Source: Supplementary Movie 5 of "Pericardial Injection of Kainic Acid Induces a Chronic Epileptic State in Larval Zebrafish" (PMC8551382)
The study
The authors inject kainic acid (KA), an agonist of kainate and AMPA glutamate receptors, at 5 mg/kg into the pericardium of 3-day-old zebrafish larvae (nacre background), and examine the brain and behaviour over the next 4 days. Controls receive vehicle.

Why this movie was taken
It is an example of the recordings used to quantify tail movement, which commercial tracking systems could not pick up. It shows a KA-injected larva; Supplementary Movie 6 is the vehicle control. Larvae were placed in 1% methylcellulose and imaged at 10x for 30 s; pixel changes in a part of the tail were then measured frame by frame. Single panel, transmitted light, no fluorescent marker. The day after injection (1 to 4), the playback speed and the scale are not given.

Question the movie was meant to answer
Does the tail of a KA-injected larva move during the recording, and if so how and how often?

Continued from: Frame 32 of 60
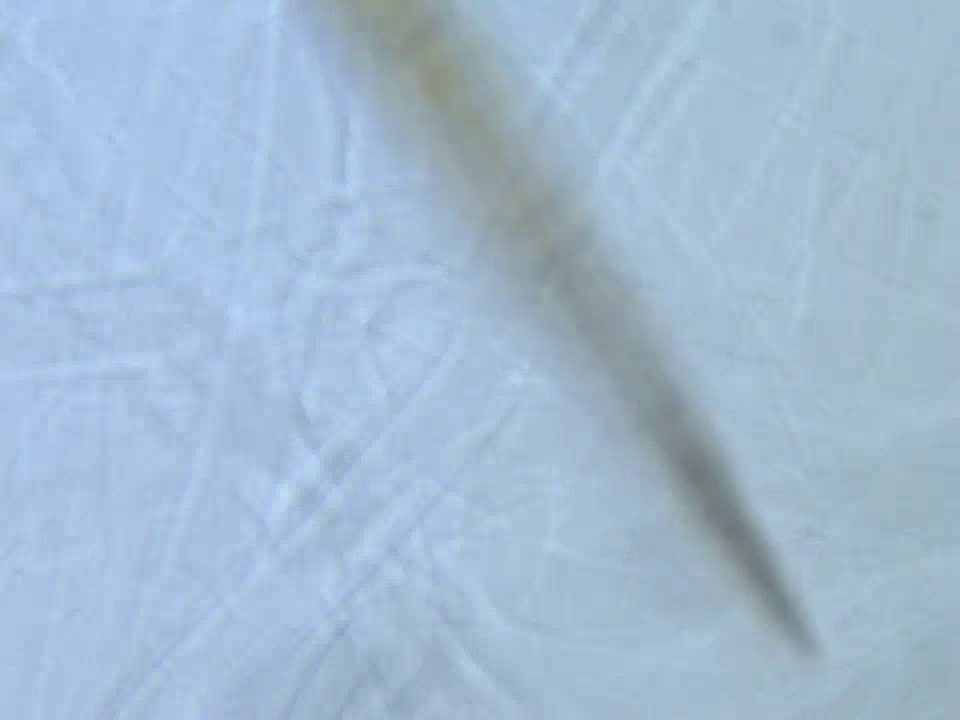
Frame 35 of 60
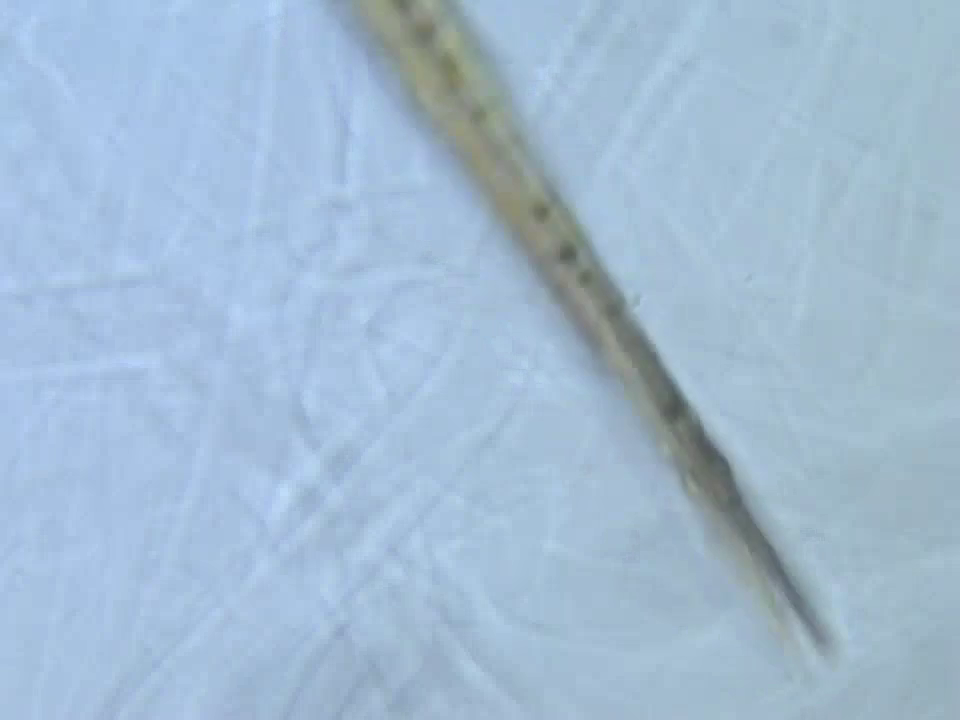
The larva keeps shaking for longer this time, then stops abruptly, and its tail changes shape during the burst. At frame 33 the average midtail bows into a shallow C as the tip shifts to one side. By 34 the tip has swung back the other way by more than a third of a trunk width, but the midtail remains bowed in the same direction. The tail has therefore swung as a whole while one side probably stays more shortened; this is not a visible alternation of bends. The trunk smear is broadest at 34 and the tail lies farthest headward.

By frame 35 the tail is straight and the iridophores and both tip margins are restored, yet it is still displaced headward and aside. The shaking has therefore stopped before the larva has slid back. The specks in the medium return as short streaks across the tail's direction, as if the gel is still settling after the movement. This separates two processes: muscle drive that ends within a frame, and slower recoil of the surroundings. Hyperexcitable bursting and struggling both remain possible.

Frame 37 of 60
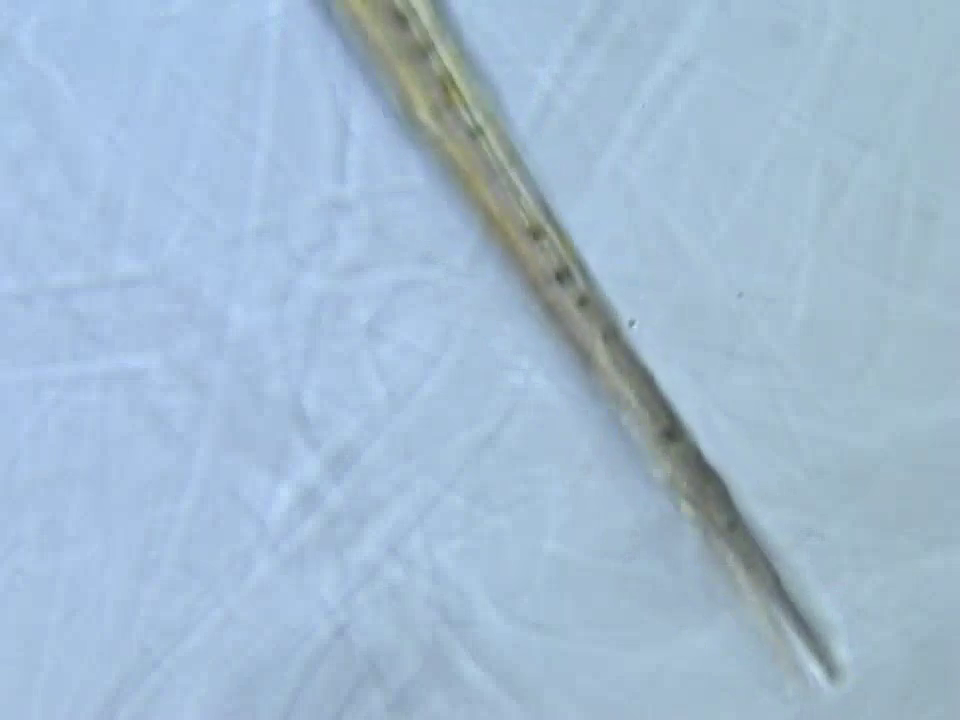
The larva is in a quiet phase, settling slowly rather than contracting again. Over these two frames the tail stays nearly straight, and the iridophores, muscle outline and tip slide tailward in shrinking steps with no C-bend. The tail also swings slightly back from the side to which it leaned. The fine bright line beside the iridophores is clear again, probably the edge of an axial structure such as the notochord. This slow return fits damped recoil after the bowed burst, without needing new motor drive.

The specks beside the tail move in roughly the same direction and by a similar distance, even those several tail widths away, while the marks behind them stay put. The methylcellulose is therefore moving with the larva as a block. The larva probably pulled the gel headward during the burst, and the gel now carries it back. Sliding between bursts therefore says little about kainate-driven muscle activity; rapid shaking and changes in tail curvature are the stronger evidence.

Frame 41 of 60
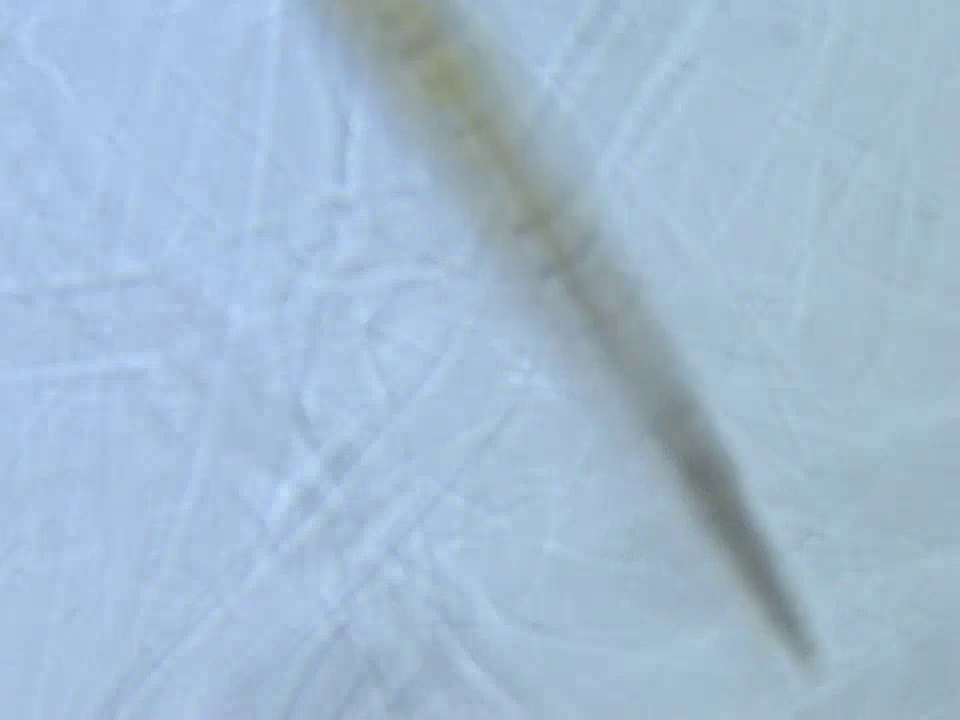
The larva ends its longest rest so far, about five frames from the return at 35, with an abrupt burst. Through frame 39 the tail stays straight and nearly sharp, its tailward slide slowing almost to a stop, so the motor circuit can pause for longer than my "little rest between bursts" implied. By frame 40 the trunk is smeared across its width, with the iridophores reduced to transverse bars, and the tail has jumped headward; frame 41 continues the burst.

The departure takes one frame rather than two, and the average midtail bows while the tip shifts the opposite way, more so at 41. Uneven left–right shortening therefore probably accompanies the rapid oscillation, though an oblique view of a dorsal–ventral curve could mimic it. Slow settling in methylcellulose interrupted by a sudden jump and two frames of shaking points to fresh muscle force rather than passive carriage. Continued smear at one mean position fits sustained oscillation, not a fixed held posture. None of this distinguishes kainate-driven discharge from struggling.

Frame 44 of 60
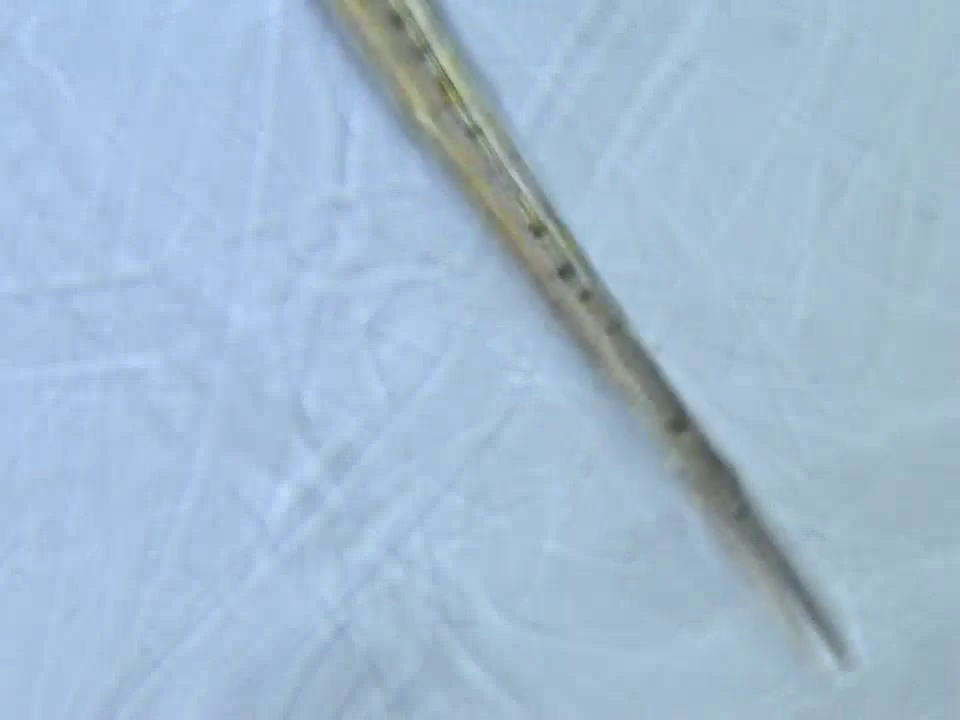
The larva shakes for about four sampled frames, then stops within one, so motor drive probably persisted or was renewed rather than simply fading. The trunk stays smeared across its width from frame 40 to 43, and the whole tail remains displaced headward. Within the burst, the bow largely relaxes at 42 as the distal tail swings aside, then returns toward the same side at 43. This reversal favours changing left–right muscle force over passive recoil. Sampling repeated brief bursts at a similar phase could mimic one long one.

By frame 44 the tail is straight, with the iridophores, bright axial line and tip margins sharp again, and it has slid back tailward. It now leans farther aside than before the burst, so the larva has probably turned slightly. If 60 frames cover 30 s, the burst lasts roughly 2 s, so "brief twitch" no longer describes every event. Mature larvae usually swim in bouts of a few hundred milliseconds, although younger ones can burst-swim for about a second [PMC8492062]. Prolonged discharge after kainate would fit, but so would a sustained struggle.

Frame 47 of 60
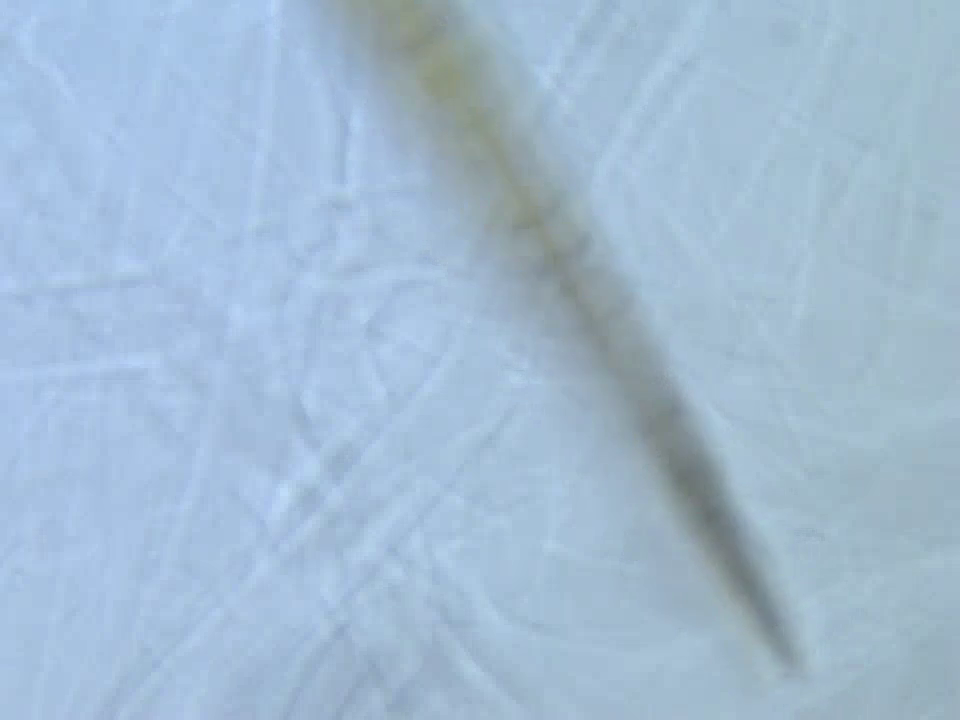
The larva starts another burst after only about two sharp frames, and the left–right imbalance builds during the shaking. At frame 45 the tail merely slides slightly, with the iridophores and both tip margins still visible. By 46 the trunk end is smeared from side to side, the tail has slid headward, and the tip has begun to move aside. By 47 the smear toward the trunk is a little broader while the tip swings clearly sideways and the midtail bows the opposite way into a shallow C.

Because the tip keeps moving after the shaking starts, force was probably renewed or shifted toward muscle on the concave side. Body yaw or an obliquely seen dorsal–ventral curve could contribute, but the bowing makes a simple rigid swing less likely. In normal swimming, contraction reaches the tail within milliseconds, so this trunk-then-tip order, if frames are about half a second apart, is not evidence of a travelling wave. Kainate-driven bursting and struggling remain indistinguishable.

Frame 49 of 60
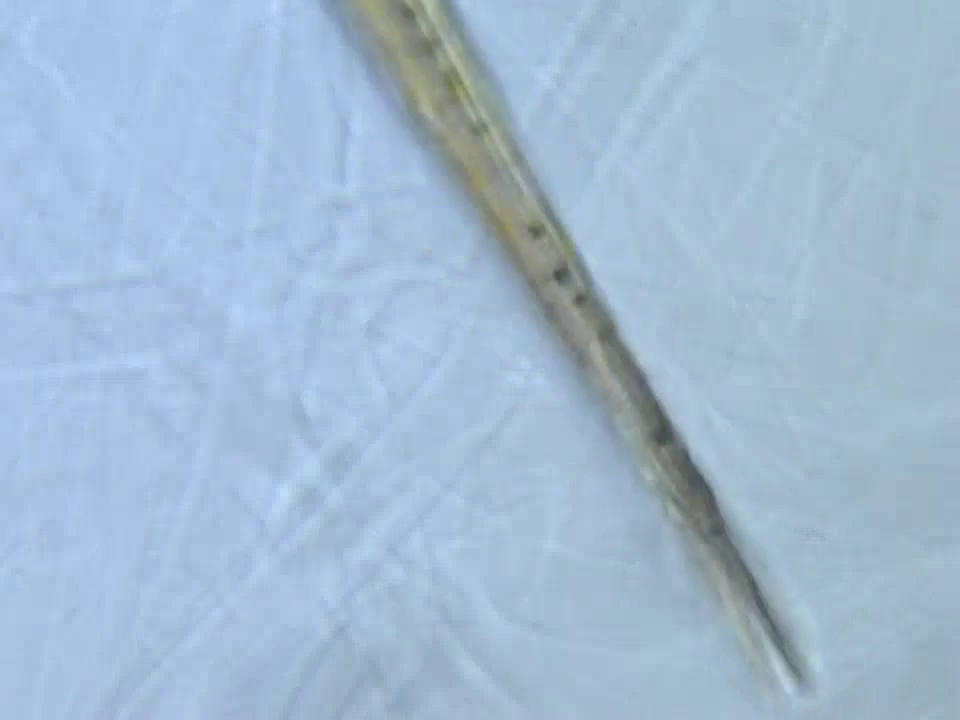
The larva ends the shaking before it releases the bend. By frame 48 the iridophores and muscle outline have become distinct again, yet the C is at its strongest: the trunk end and midtail lie to one side and the tip has swung further to the other. By 49 the midtail has moved back and the tip has returned, leaving the tail nearly straight. At 17–19 the bow relaxed while the tail was still smeared, so the order is not fixed.

Here the bend can be seen almost free of smear, which supports a real curve of the tail rather than an artefact of averaging many beats. It probably reflects muscle on the concave side staying shortened after rapid oscillation stops, although delayed recoil in the methylcellulose could contribute. The bright axial line and both tip margins are sharp again by 49. No opposite bend appears, so recoil of the notochord and body wall suffices without a counterstroke. The event lasted about three frames, neither the briefest nor the longest.

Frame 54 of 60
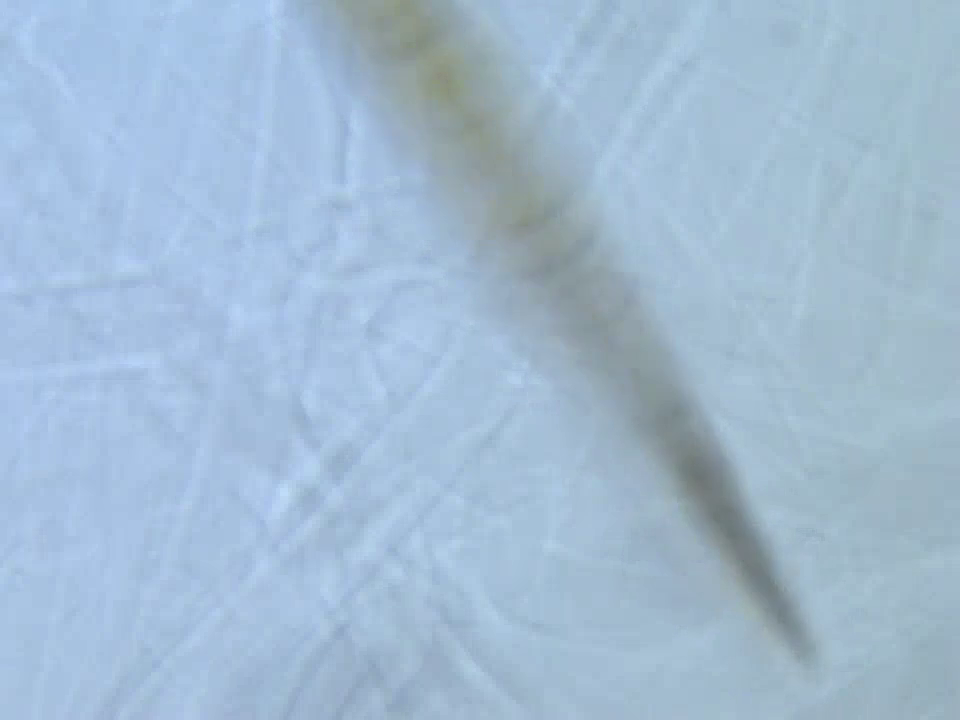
The larva produces a weak movement followed by a much stronger burst, so the force on its body is graded rather than all-or-none. At frame 50 the trunk end softens only partly, with the iridophores still visible. By 51 they are sharp again, yet the tail has swung to one side, hardly at the iridophores and by nearly a third of a trunk width at the tip, while staying almost straight. The tail has therefore leaned as a unit after the weak movement, with little sign of a distal bend. A small turn of the trunk could carry it, or weak one-sided contraction spread along the tail.

After one sharp posture at 52, the trunk is smeared abruptly from side to side at 53. By 54 the smear is broader and reaches the midtail, while the iridophores and tip slide further headward. This progression suggests sustained or renewed drive. Variable recruitment of motor neurons would explain both sizes, whether from kainate-induced hyperexcitability or struggling; the shape of individual strokes is not resolved in either event.

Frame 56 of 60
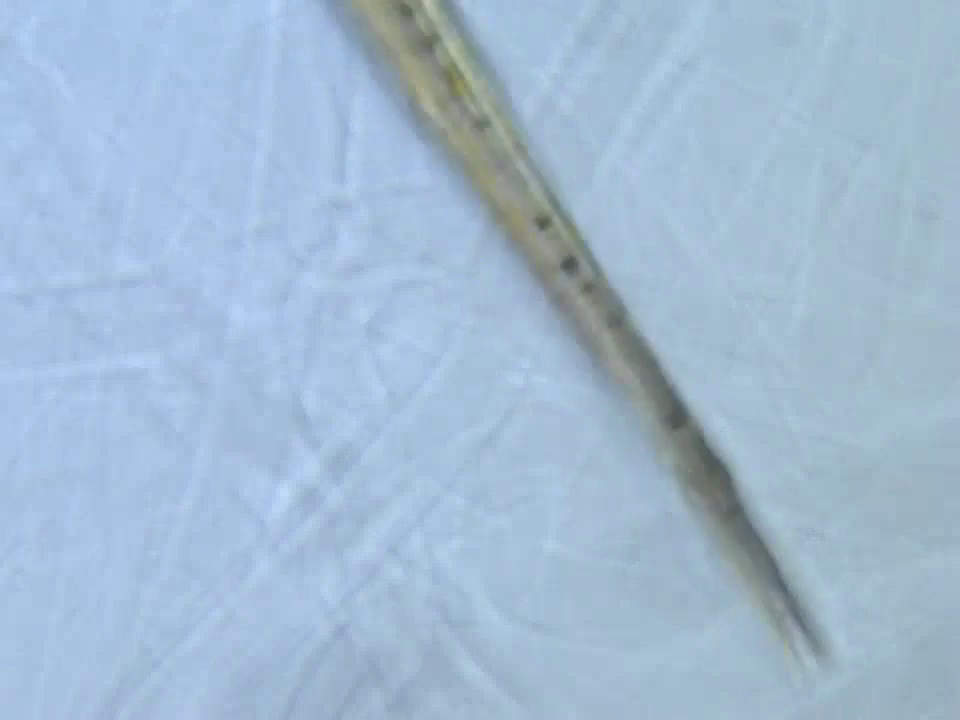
The larva ends the strong burst with a clear change in tail shape and then an abrupt stop, so force on the body probably shifted before it was released. At frame 55 the trunk is still smeared but less broadly, so the sweep may be shrinking. The midtail bows to one side and the tip moves to the other, giving the deepest average C so far. A left–right imbalance in muscle shortening is likely, although a tip lagging in the methylcellulose could look similar.

By frame 56 the tail is nearly straight, with the iridophores, the bright axial line and both tip margins sharp again, though it still lies slightly headward and leans aside. The body therefore stops shaking and straightens before it has fully slid back. Elastic recoil of the notochord and body wall would favour this return; an active counterstroke could add to it. Lasting about three frames, this event matches the one at 46–48, including its bend late in the burst, and still does not separate kainate-driven bursting from struggling.

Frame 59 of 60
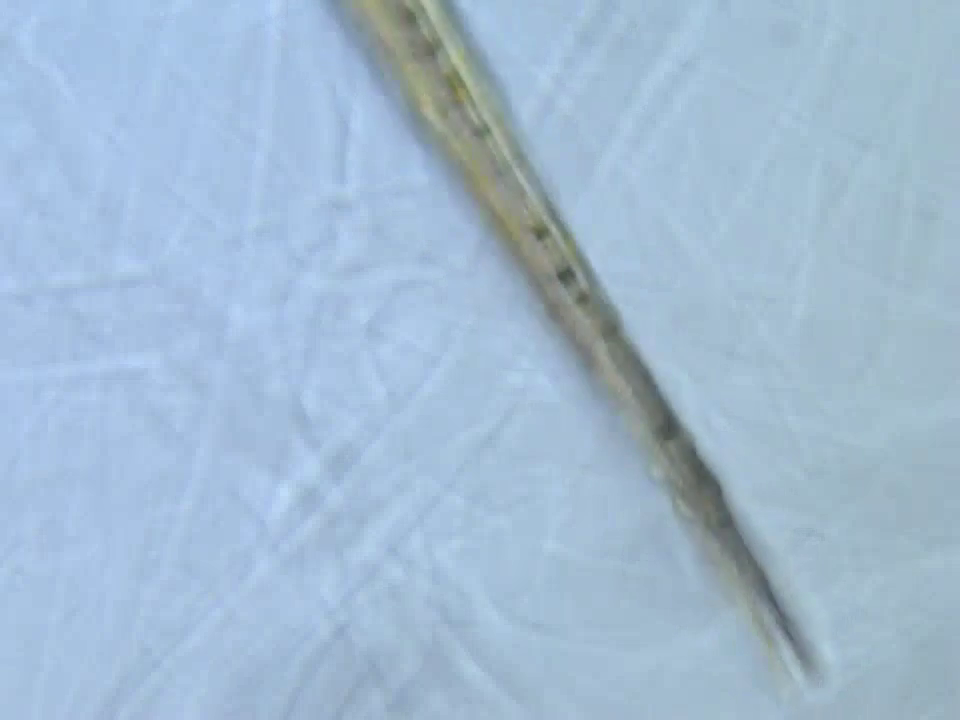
The larva makes its briefest full burst yet: the trunk is smeared and still again within two frames, so this force ended quickly. Through frame 57 the tail stays sharp and creeps slightly tailward; at 58 the iridophores are reduced to transverse bars and slide headward, with the tip least affected; by 59 they are back.

The iridophores return almost to their frame 57 position, but the distal tail sits progressively farther aside, a slight change of angle. Weak one-sided shortening could cause it, but so could a thin tip lagging in methylcellulose.

Across the movie the larva shows about ten strong bursts after the opening one, plus a weak movement at 50, variable in size, duration and spacing. The tail is therefore not paralysed. A vehicle-injected larva filmed for the same number of frames only drifts slowly, staying sharp throughout, so neither handling nor the medium alone makes bursts inevitable. One quiet larva could simply have been resting. Irregular discharge from kainate-sensitized circuits is a reasonable guess, but swimming or struggling remains possible, and the beats within each burst are unresolved.

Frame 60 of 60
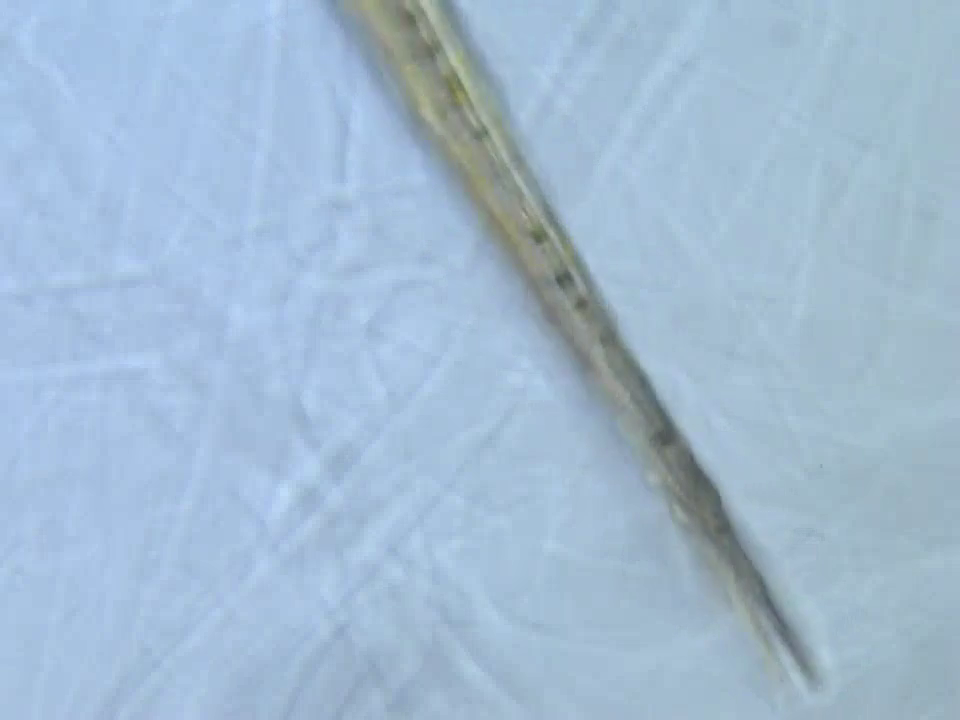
The larva ends the movie settling rather than starting another burst. The tail stays sharp while its iridophores and tip slide slightly tailward. The midtail and distal tail also continue a little farther sideways in the direction they took after the last burst, so they are moving on from the earlier posture rather than back toward it. The lack of smear argues against renewed rapid contraction. Slow recoil in the methylcellulose, a small turn of the body, or a change in muscle tone could each cause this drift.

The larva's tail is thus moving and returns repeatedly to a nearly straight form, with about ten strong bursts after the opening one. Because the shaking is widest toward the trunk, pixel change in the tail would register whole-body movement as well as local tail contraction. The vehicle larva filmed in the same way shows only slow drift, which makes these bursts stand out but compares just two animals. Irregular bursting from a kainate-sensitized circuit remains a guess; more larvae and faster video would be needed to distinguish it from ordinary swimming or struggling.

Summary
The larval tail is driven by spinal motor neurons. Glutamatergic excitation and crossed glycinergic inhibition normally make its two sides contract alternately, and kainic acid would act on the central neurons upstream of muscle. Here the larva repeatedly shakes its trunk and tail from side to side faster than the exposure can follow, then stops in a nearly straight posture. The shaking draws the iridophores into bars across the tail while their spacing along it is kept, and the marks behind do not change, so rapid sideways movement explains it better than a loss of focus. Each burst also shifts the tail headward, and the tail slides back afterwards with the surrounding methylcellulose. The movie opens during a burst (frames 1–4). Ten strong bursts and a weak movement at 50 follow. They vary from about one sampled frame (58) to four (25–28, 40–43), and about half of all frames are smeared; the longest rest runs from 35 to 39. Shallow average bends accompany several (8, 17, 33–34, 41, 43, 47–48, 55), all toward the same side. If the 60 frames span 30 s, strong bursts come on average every 2–3 s and the longest last about 2 s.

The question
The tail clearly moves: compare the smeared trunk at frames 16, 28 and 41 with the still postures at 20, 30 and 37. The movement is rapid, mainly sideways and widest toward the trunk, with a small slow bend best seen at 48 and 55. I count eleven departures after the opening burst, including the weak one, irregular in duration and spacing. The beat rate inside a burst and the presence of a swimming wave cannot be read, because many strokes may be merged in each frame. The vehicle larva filmed for the same number of frames shows only slow, steady drift with its tail sharp throughout. The contrast fits greater motor activity after kainic acid, but it is one larva of each kind, and the day after injection is not given. Seizure-like discharge remains a guess.

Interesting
First, the trunk sweeps more widely than the tip, the reverse of an ordinary tail beat. Drive concentrated farther forward, or a tip held by the methylcellulose, could do this; some roll or heave may add to it. I am fairly sure of the sideways shaking and unsure of its cause. High-speed video of the whole larva would show whether the sides alternate and which way a wave travels.

Second, each burst shifts the larva headward, and at 35–38 it slides back in shrinking steps together with specks in the medium. That suggests forward thrust stretching a springy medium, so these could be swim bouts that go nowhere; confidence is moderate. Tracking added beads during fast video would separate thrust from recoil.

Third, the longest bursts would last about 2 s, whereas mature beat-and-glide bouts last a few hundred milliseconds and early burst swimming about a second [PMC8492062]. Prolonged discharge in a kainate-sensitized circuit is one explanation and struggling another; confidence is low, since the frame interval is uncertain. Recording left and right motor roots in paralysed kainate and vehicle larvae, with and without kainate/AMPA receptor blockers, would test it.

